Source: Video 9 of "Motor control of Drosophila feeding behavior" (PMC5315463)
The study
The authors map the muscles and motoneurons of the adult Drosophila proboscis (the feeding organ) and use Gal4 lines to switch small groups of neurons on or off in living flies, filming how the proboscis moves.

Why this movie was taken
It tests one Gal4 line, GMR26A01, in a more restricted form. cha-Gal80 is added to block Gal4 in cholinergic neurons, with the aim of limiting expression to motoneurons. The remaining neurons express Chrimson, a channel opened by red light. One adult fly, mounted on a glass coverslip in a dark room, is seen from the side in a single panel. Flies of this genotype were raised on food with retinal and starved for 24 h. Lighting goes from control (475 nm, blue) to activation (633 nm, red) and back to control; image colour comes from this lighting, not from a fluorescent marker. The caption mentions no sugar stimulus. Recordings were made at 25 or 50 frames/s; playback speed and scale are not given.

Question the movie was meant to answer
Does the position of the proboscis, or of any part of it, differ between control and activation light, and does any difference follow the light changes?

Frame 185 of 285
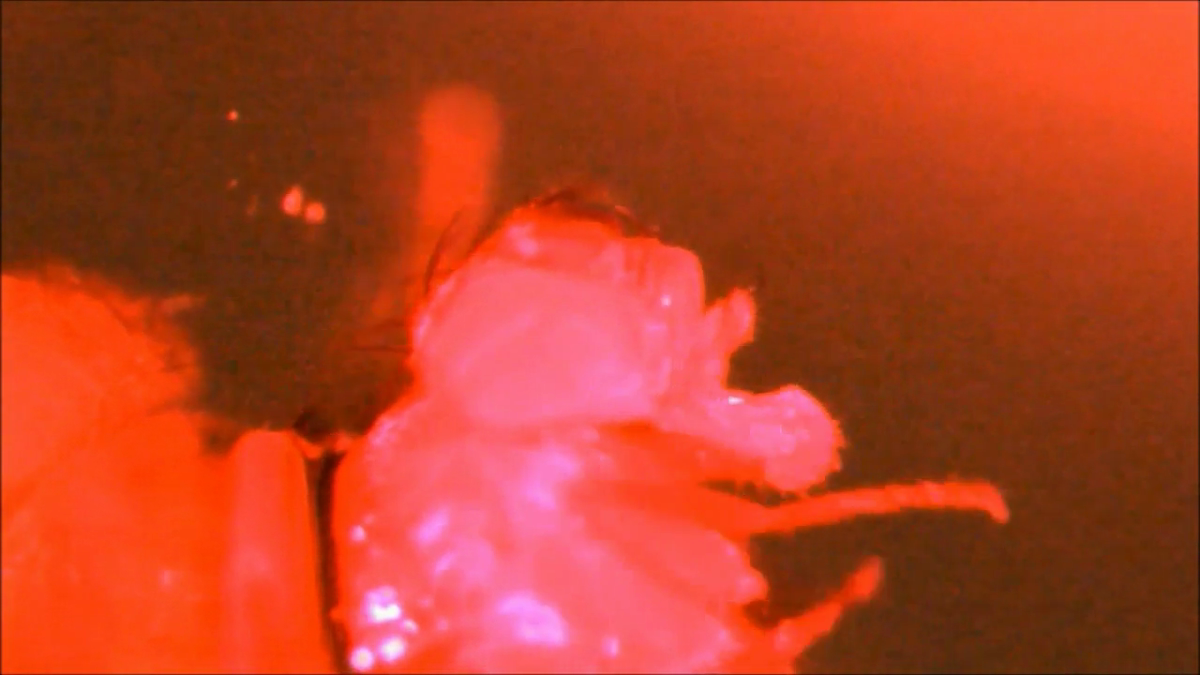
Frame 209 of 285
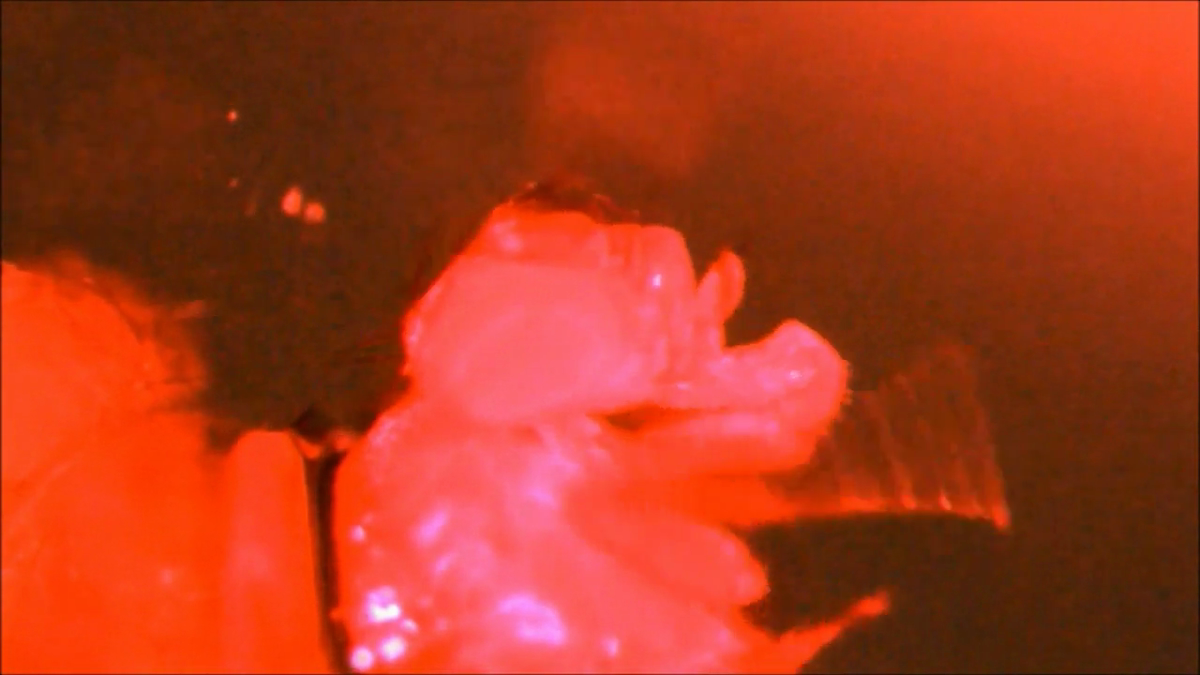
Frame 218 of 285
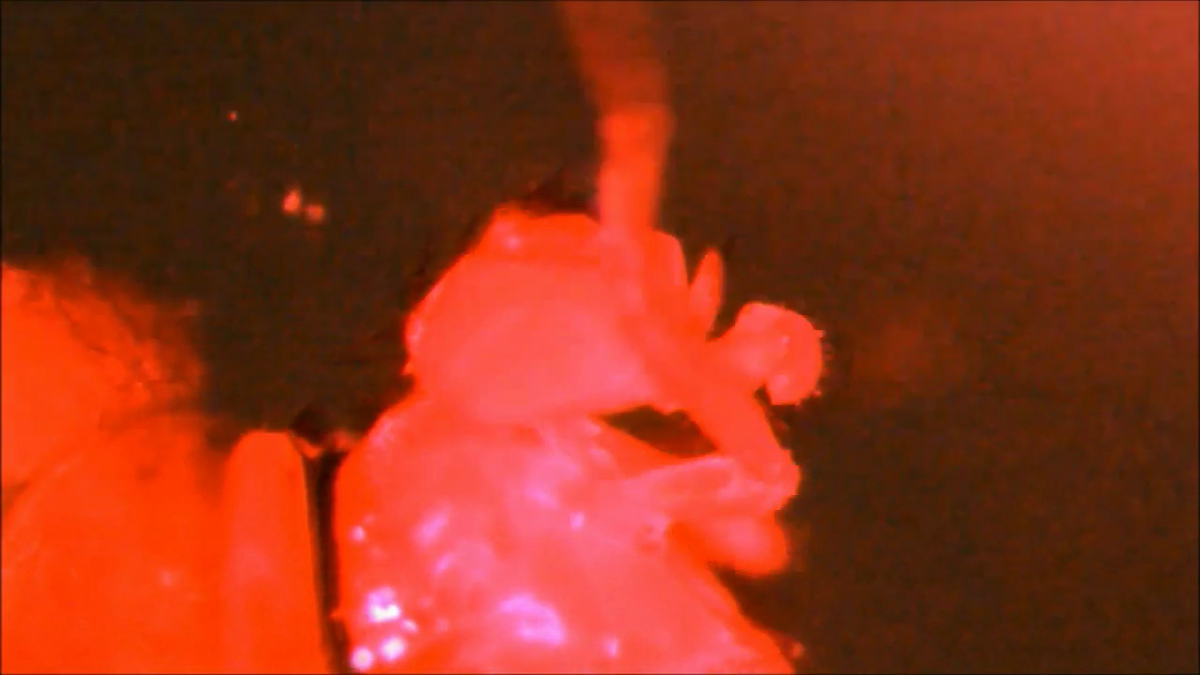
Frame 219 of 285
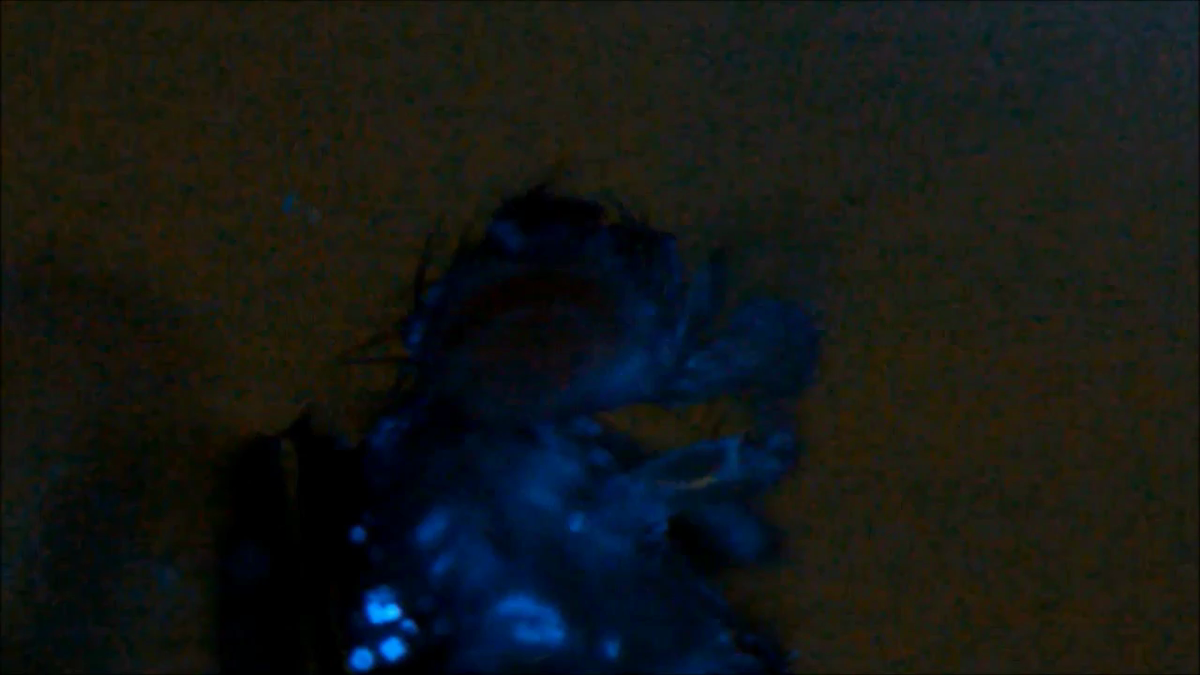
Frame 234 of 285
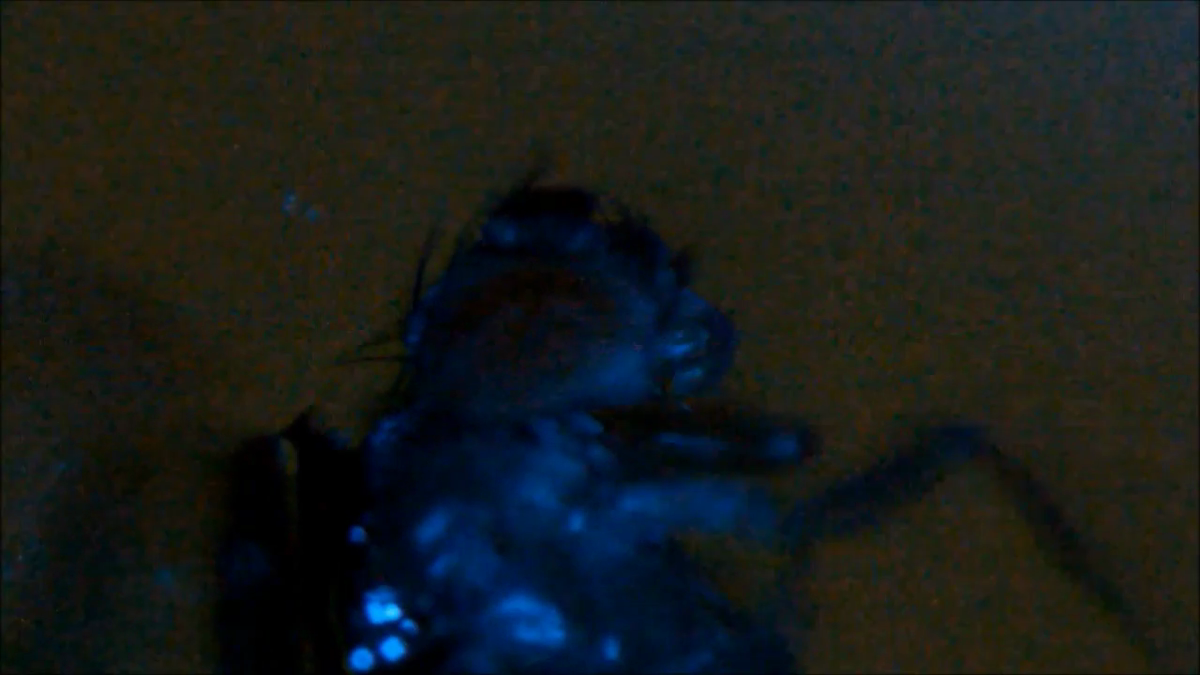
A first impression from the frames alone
The labella drift dorsally under constant red light and fold back along a different path from the one they took going out. Seen: the labella move forward (frames 169-179) and then swing to their lowest position (about 185). They next sit progressively closer to palp level (190, 201, 207, 209, 212) and stay there at 218-223. By eye the rise is most of a labellar width, while the lower eye margin barely moves. Retraction then starts from this raised position and goes nearly straight back to the face (223-234), so the outward and return paths form a loop. The notes describe single tips and dips, not this trend. Inference: haustellum extensor drive may fade through Chrimson desensitisation, motoneuron adaptation or muscle fatigue while rostrum drive persists. Alternatively, an antagonist may be recruited slowly, or repeated leg strokes may ratchet the haustellum upward. If neural, constant activation does not produce a constant posture, and a simple extended/retracted score would miss this.

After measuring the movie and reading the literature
Proboscis rise is partly the head tilting
Under steady red light the tip of the fly's feeding organ ends up higher than it started, but about 40% of that rise is the head tipping up, the rest appears mainly late and begins next to a passing leg, and its cause was not tested.

What could not be shown comes first. No head-fixed or leg-free recording exists, my leg-contact score did not predict labellar height, and head registration across the red-blue change failed. The cause of the rise is therefore untested.

The raw movement is real in this one fly. The labella reach their lowest point at frame 185 and sit 70-93 px higher at 210-218, near one labellar width. The head meanwhile tips about 7 degrees, so that in head coordinates about 48 of 78 px remain: some 40% is head motion. Head angle also wanders in blue light.

The remaining rise is not gradual. A trend exists over the whole of 185-218, but it comes from the end: none from 185 to 205 (p=0.53), a clear one from 206 (p=0.008; nominal, frames are not independent). The starting low level is regained after both earlier lifts, which coincide by eye with a leg (2 of 2). Legs are also close in some low frames, so coincidence does not prove a push. The lasting step at 209-210 begins with a leg beneath the haustellum; the palps move faceward, and the new height persists where a gap is visible. Rostrum movement and head yaw cannot be separated from haustellum flexion.

The raw return path is nearly level and higher than the outward one. How much of this loop belongs to the proboscis is unknown.

Other movies are mixed. In Video 7 the head-fixed labella rise 30-40 px smoothly, partly together with the palps, and reach does not fall. This speaks against legs and head tilt as a complete account. In Video 10 the labella rise 25-35 px from two brief early low points, then hold between leg lifts; after a lift they take 10-18 frames to settle back. Reach is shorter from 213 onward under red, but it partly recovers by 237 and legs are often at the proboscis. TrpA1 Video 6 holds posture.

The source paper expects and reports constant posture; the text passages, Figures 5 supp 1, 6, 6 supp 1, 9 and 10 and Supplementary file 1 give no time course under constant light. The nearest opened paper, PMC7316511, separates head, rostrum and haustellum angles and assigns muscle 2-1 to rostrum retraction. What is left as new is small: posture was not constant in 3 of 3 Chrimson movies of this line. Fatigue or desensitisation is neither shown nor excluded. A glued head, forelegs removed and longer pulses would decide.

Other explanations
A. Waning extensor drive (desensitisation, adaptation, fatigue), about 15%. For: Video 10 tracked head-fixed x 632-646 (183-199) falls to 538-619 (213-293) with red on until 297. Against: it re-extends within the same light, 538 (221) to 619 (237), after a leg pass; legs are at the proboscis in many late frames; early rebounds are no faster (about 18 frames after 149); Video 7 holds its reach, and its head-fixed x increases from 783 to about 820; Video 6 holds posture.
B. The activated muscle retracts the rostrum: McKellar et al. list muscle 2-1 as mn2D, a rostrum retractor from the extended position. About 10%. For: palps move faceward at 209-210. Against: late onset tied to a leg stroke; in Video 7 reach grows.
C. Slow rostrum movement or rotation, palps and labella rising together: in Video 7 head-fixed palps rise about 300 to 280 while labella rise 360 to 330. About 10% for Video 9; there the labella also approach the palp (about 149 px at 185, 105 px at 211, by eye).
D. Head yaw or roll: palps look different from 210. One camera cannot exclude it; it could supply part of the 48 px. About 5% as sole cause.
E. Steady ratchet by leg strokes: not supported, since the low level is regained after 2 of 2 earlier lifts.
F. Splice, repeated frames or brightness: rejected; no repeats in the interval, head correlation mostly above 0.95 in the narrow box.

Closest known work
Nearest: PMC7316511 (McKellar et al. 2020; opened, matching passages only). Same: reach is split into head, rostrum and haustellum angles, joints are coupled, motoneurons driven with CsChrimson. It assigns haustellum extension to mn4 and rostrum retraction to mn2D/2V. Different: in the passages read, no change during constant light and no loop. PMC5315463 (source; opened): constant posture, no time course. Not opened, abstracts only: PMC9882754 (labellar displacement sensors feeding proboscis motor circuits) and PMC12324252 (passive leg forces). Six searches returned no report of this. Left as new: only that posture was not constant in 3 of 3 Chrimson movies of this line, cause unknown.

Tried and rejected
My first draft claimed that head correction removes the whole Video 10 rise; denser tracking (scores mostly above 0.93) shows low points at y 370 (131) and 358 (145) before a level of 321-336 (181-199), so I withdraw that. The draft also compared a 95 px raw Video 7 rise with a 30 px corrected one from different start frames; matched values are 94 to about 40 px (from 134) or about 72 to about 30 px (from 138). Video 10 dips are uneven, and leg lifts lie between them. I also withdraw the estimate that the loop shrinks to 15-20 px, because red-blue head registration failed. Palp tracking in Video 9 jumped, so palp values are by eye. First Video 7 tracking failed on a saturated channel and was redone. The leg score was uninformative.

